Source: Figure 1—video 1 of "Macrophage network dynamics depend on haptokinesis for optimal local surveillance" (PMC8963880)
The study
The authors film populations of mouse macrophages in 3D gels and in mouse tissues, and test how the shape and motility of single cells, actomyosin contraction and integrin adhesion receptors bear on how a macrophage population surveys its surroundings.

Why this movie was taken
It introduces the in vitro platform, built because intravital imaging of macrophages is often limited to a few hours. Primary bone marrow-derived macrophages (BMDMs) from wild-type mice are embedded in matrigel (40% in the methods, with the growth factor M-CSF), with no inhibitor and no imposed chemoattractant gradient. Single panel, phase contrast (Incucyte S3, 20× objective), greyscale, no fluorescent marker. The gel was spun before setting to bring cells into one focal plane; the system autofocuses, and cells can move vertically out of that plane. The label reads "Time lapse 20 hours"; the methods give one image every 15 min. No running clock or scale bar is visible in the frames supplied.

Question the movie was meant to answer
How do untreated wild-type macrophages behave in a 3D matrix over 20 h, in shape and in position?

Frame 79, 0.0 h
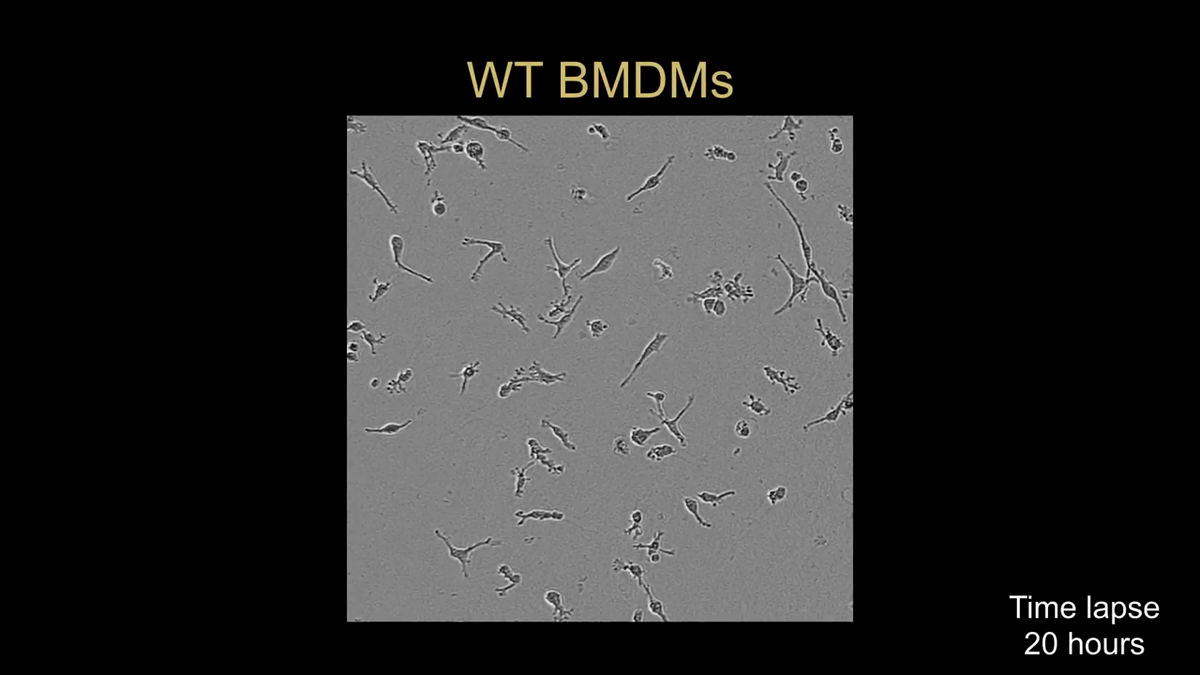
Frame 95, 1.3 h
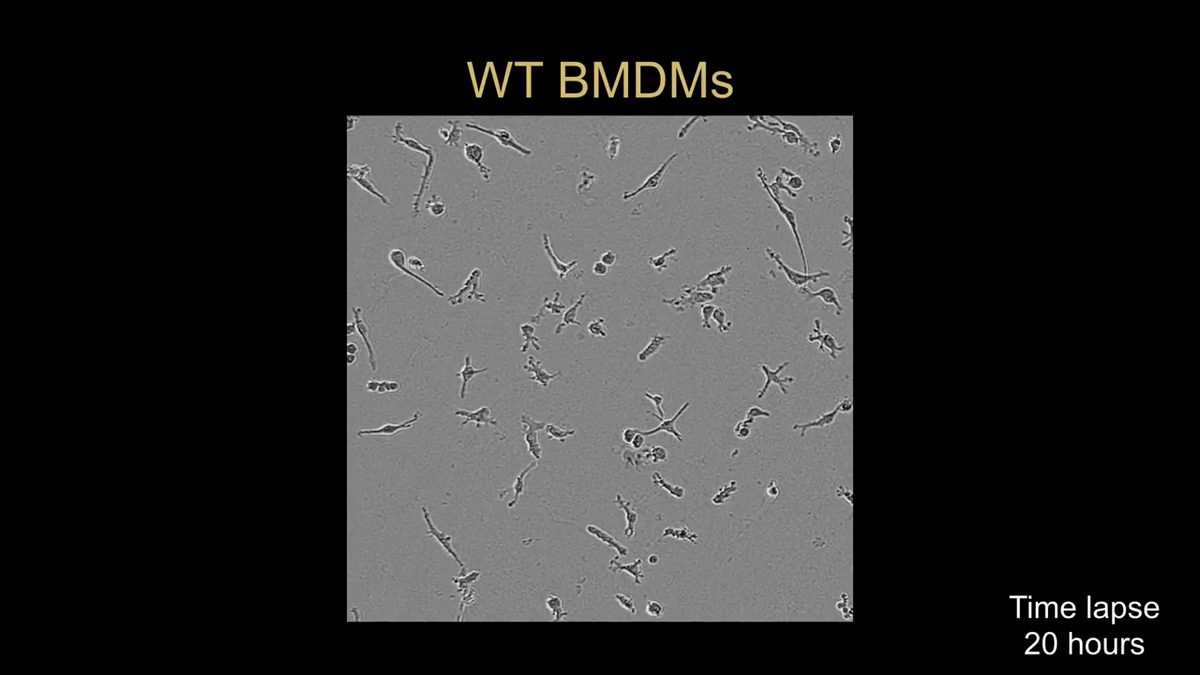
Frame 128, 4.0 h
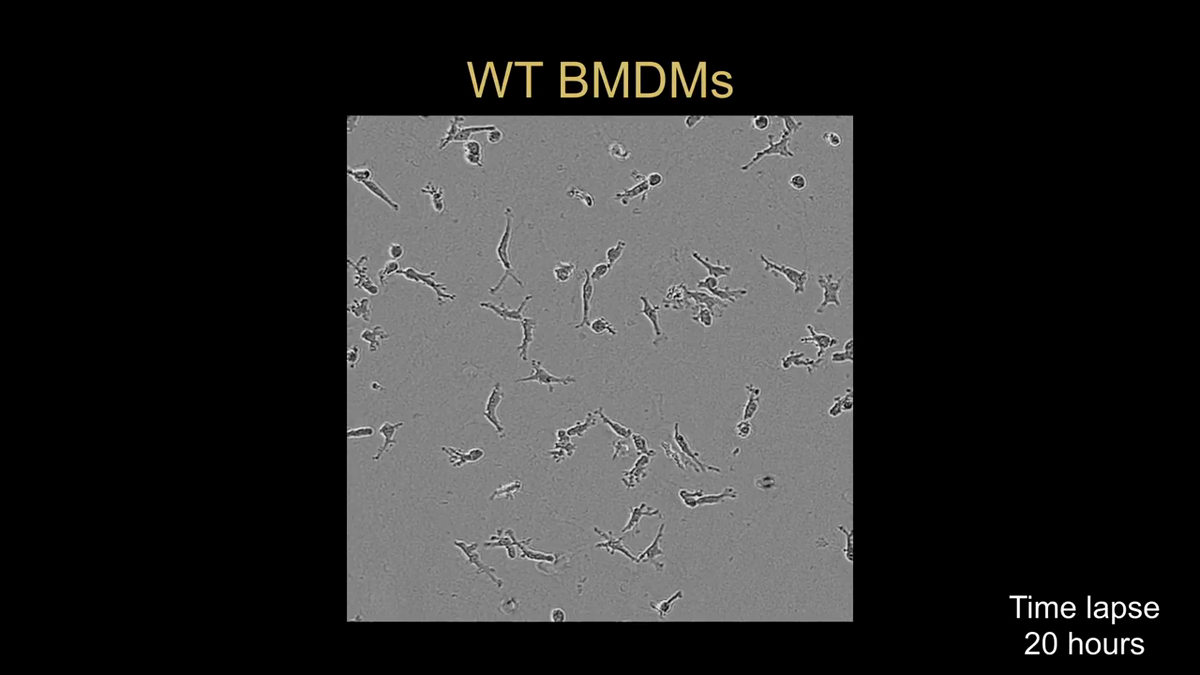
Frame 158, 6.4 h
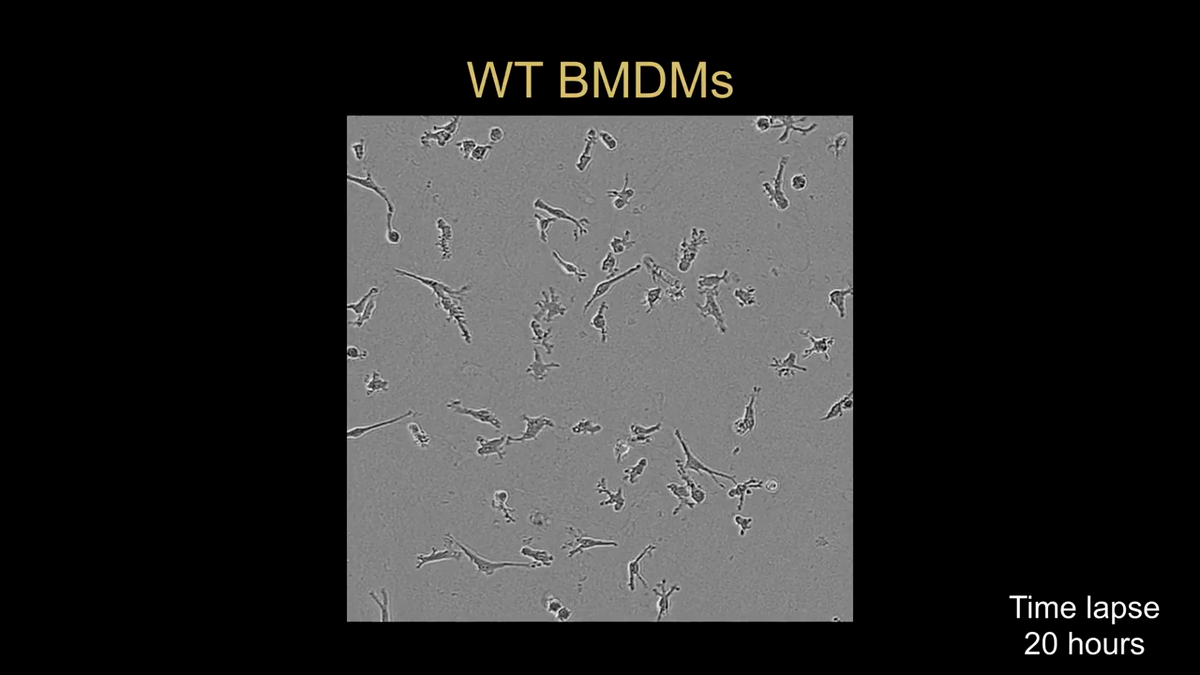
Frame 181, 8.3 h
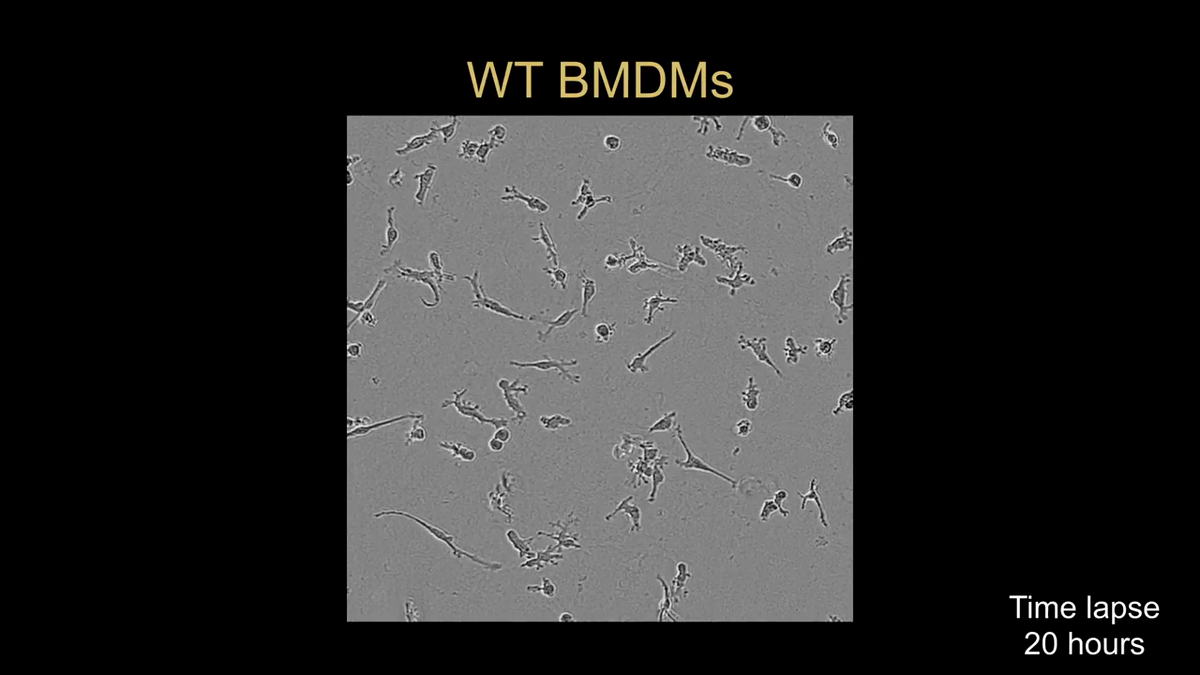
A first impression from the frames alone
The gel gains faint lines and outlasting outlines, which may be tracks or residues left by macrophages. Frames: the gel looks fairly smooth at 0.0 h, but faint lines and marks between cells are more evident from about 11-12 h onward. A faint hairpin-shaped outline stays near one place from about 4.5 to 9.6 h although no spread cell body fills it. Known: macrophages can degrade and remodel basement-membrane gels and can leave membrane fibres behind. Inference: the marks could be tunnels, pulled matrix, or retraction fibres and shed membrane. If cells later reuse them, they would be a physical memory that guides re-extension and local meeting. Focus drift, settling of the gel or contrast processing could also add texture.

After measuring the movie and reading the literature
Moving macrophages leave hours-long imprints in the gel
In these films, gel that a macrophage has just left usually keeps a faint line texture for hours (17 of 20 vacated footprints after 4 h), but what the mark is made of, and whether later cells use it, is untested.

First, what could not be tested: nothing in these movies labels matrix or membrane, blocks proteases or shows cell-free gel. The cause of the marks, and any use by later cells, is therefore open.

What is seen is that wild-type macrophages leave traces. Of 20 footprints vacated 4 h earlier in this movie, 17 carried more line texture than the gel around them; of 22 places a cell would reach 4 h later, 15 did, with a far smaller median difference (0.100 against 0.013). At 2, 3 and 5 h the counts are 13 of 15, 16 of 19 and 21 of 27. When all faint structures are excluded, too few footprints remain to decide, so blurred cells may contribute.

The hairpin is the clearest single case. A cell lies there for two hours, withdraws, and its empty outline stays from 2.5 to about 10 h, through two encoder refreshes. A second outline, in the bead movie, lasts about 16 h. The same kind of mark appears, unremarked, in a published still at 2:30 and 15:00.

The first reader's gel-wide increase after 11 h is not confirmed. Average texture jumps with the encoding, and untouched gel becomes smoother. Gel visited only earlier has more texture than gel visited only later, and the excess fades over about 10 h. Across the old border the step is much larger after a visit than before.

Three of three other movies tested agree overall, but not everywhere: beta1-deficient cells, which hardly move, show the opposite at early times and little later, and the neutrophil movie shows nothing early. Encoder refreshes there could not be verified.

The best explanation is reshaping of the gel by the cell. It is an inference. Path-making by macrophages in dense matrix is already described; what is left as new is the label-free, footprint-linked mark and its rough lifetime. The source text does not mention it, nor do Figures 1 and 5, Figure 1-figure supplement 1 or the statistics table.

Memory remains speculation. Covered gel is re-entered 2.7 times as often as unvisited gel, against 1.0-2.1 for displaced maps, but the intervals overlap, the strictest rule gives 1.54 [0.35-8.19], and stronger marks are not consistently preferred. Footprint guidance is established for epithelial cells on flat patterns, not here.

Next: labelled laminin with a membrane dye, a protease inhibitor, cell-free gel, and removal of the first cells before adding newcomers.

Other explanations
1. Shed membrane or retraction fibres as main substance, p 0.25. For: thin, line-like, fading marks. Against: 2 of 2 followed marks are cell-shaped outlines. Not separable without a dye.

2. Out-of-focus cell parts, p 0.08. For: the paper says cells leave the plane; the excess shrinks under the strict mask, and the strict footprint count is uninformative. Against: before/after asymmetry and decay.

3. Encoding ghost, p 0.04. For: texture resets at refreshes; other-movie refreshes unverified. Against: hairpin crosses two refreshes; vacated gel correlates with the old cell image at -0.14 to +0.02, where a ghost predicts positive; the fig5 imprint is also in a published still. Earlier compression of the authors' file is not excluded.

4. Focus drift or settling, p 0.03. Against: shift under 1 px between windows; never-visited gel loses texture. Cell-free gel not available.

5. Marks guide later cells, p 0.10. For: covered gel is entered 2.7 times as often as unvisited gel (CI 2.0-3.7) v 1.0-2.1 for displaced maps; longer history without the absence rule 1.8 and 1.7 v at most 1.42. Against: the CI overlaps the displaced maps; with the strictest rule 1.54 [0.35-8.19], and displaced maps up to 5.2; entry does not consistently favour stronger marks (+0.023 +/- 0.012; -0.008 +/- 0.012). Returning cells and focus changes not separated; no tracked-cell test was run.

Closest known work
PMC4594015 (opened), nearest: macrophages in low-porosity matrix migrate mesenchymally and create paths by proteolysis, ingestion and compaction. Same: macrophages, dense 3D matrix, path-making. Left as new here: label-free, footprint-by-footprint marks of mouse macrophages in basement-membrane gel, with a rough lifetime of about 10 h; I did not find these in the passages read. PMC8257581 (opened): MDCK epithelial cells leave long-lived fibronectin and laminin footprints that steer their path; 2D patterned surfaces, guidance tested there. PMC5936769 (not opened, abstract only): podosome- and protease-dependent 3D migration in human dendritic cells.

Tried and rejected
Global background texture: dominated by encoder steps. First visited/never comparison: visited flat, never-visited falling, already-visited gel mixed in. Large hairpin template: spoiled by neighbours; at refreshes 0.26 and 0.28, but also 0.21 at 301 when the mark is gone, so replaced by a tight one. Strict-mask footprint count: too few. Finding refresh frames in other movies from frame change: failed. Rings and crescents in fig7-video2 as vacated neutrophil cavities: ring has no neutrophil at its place in the earliest frame shown, crescent larger and offset, not used. Eaten beads left no obvious bead-shaped hole. Entry v mark strength: no consistent effect. Reader's 4.5-9.6 h window: the outline starts at about 2.5 h.

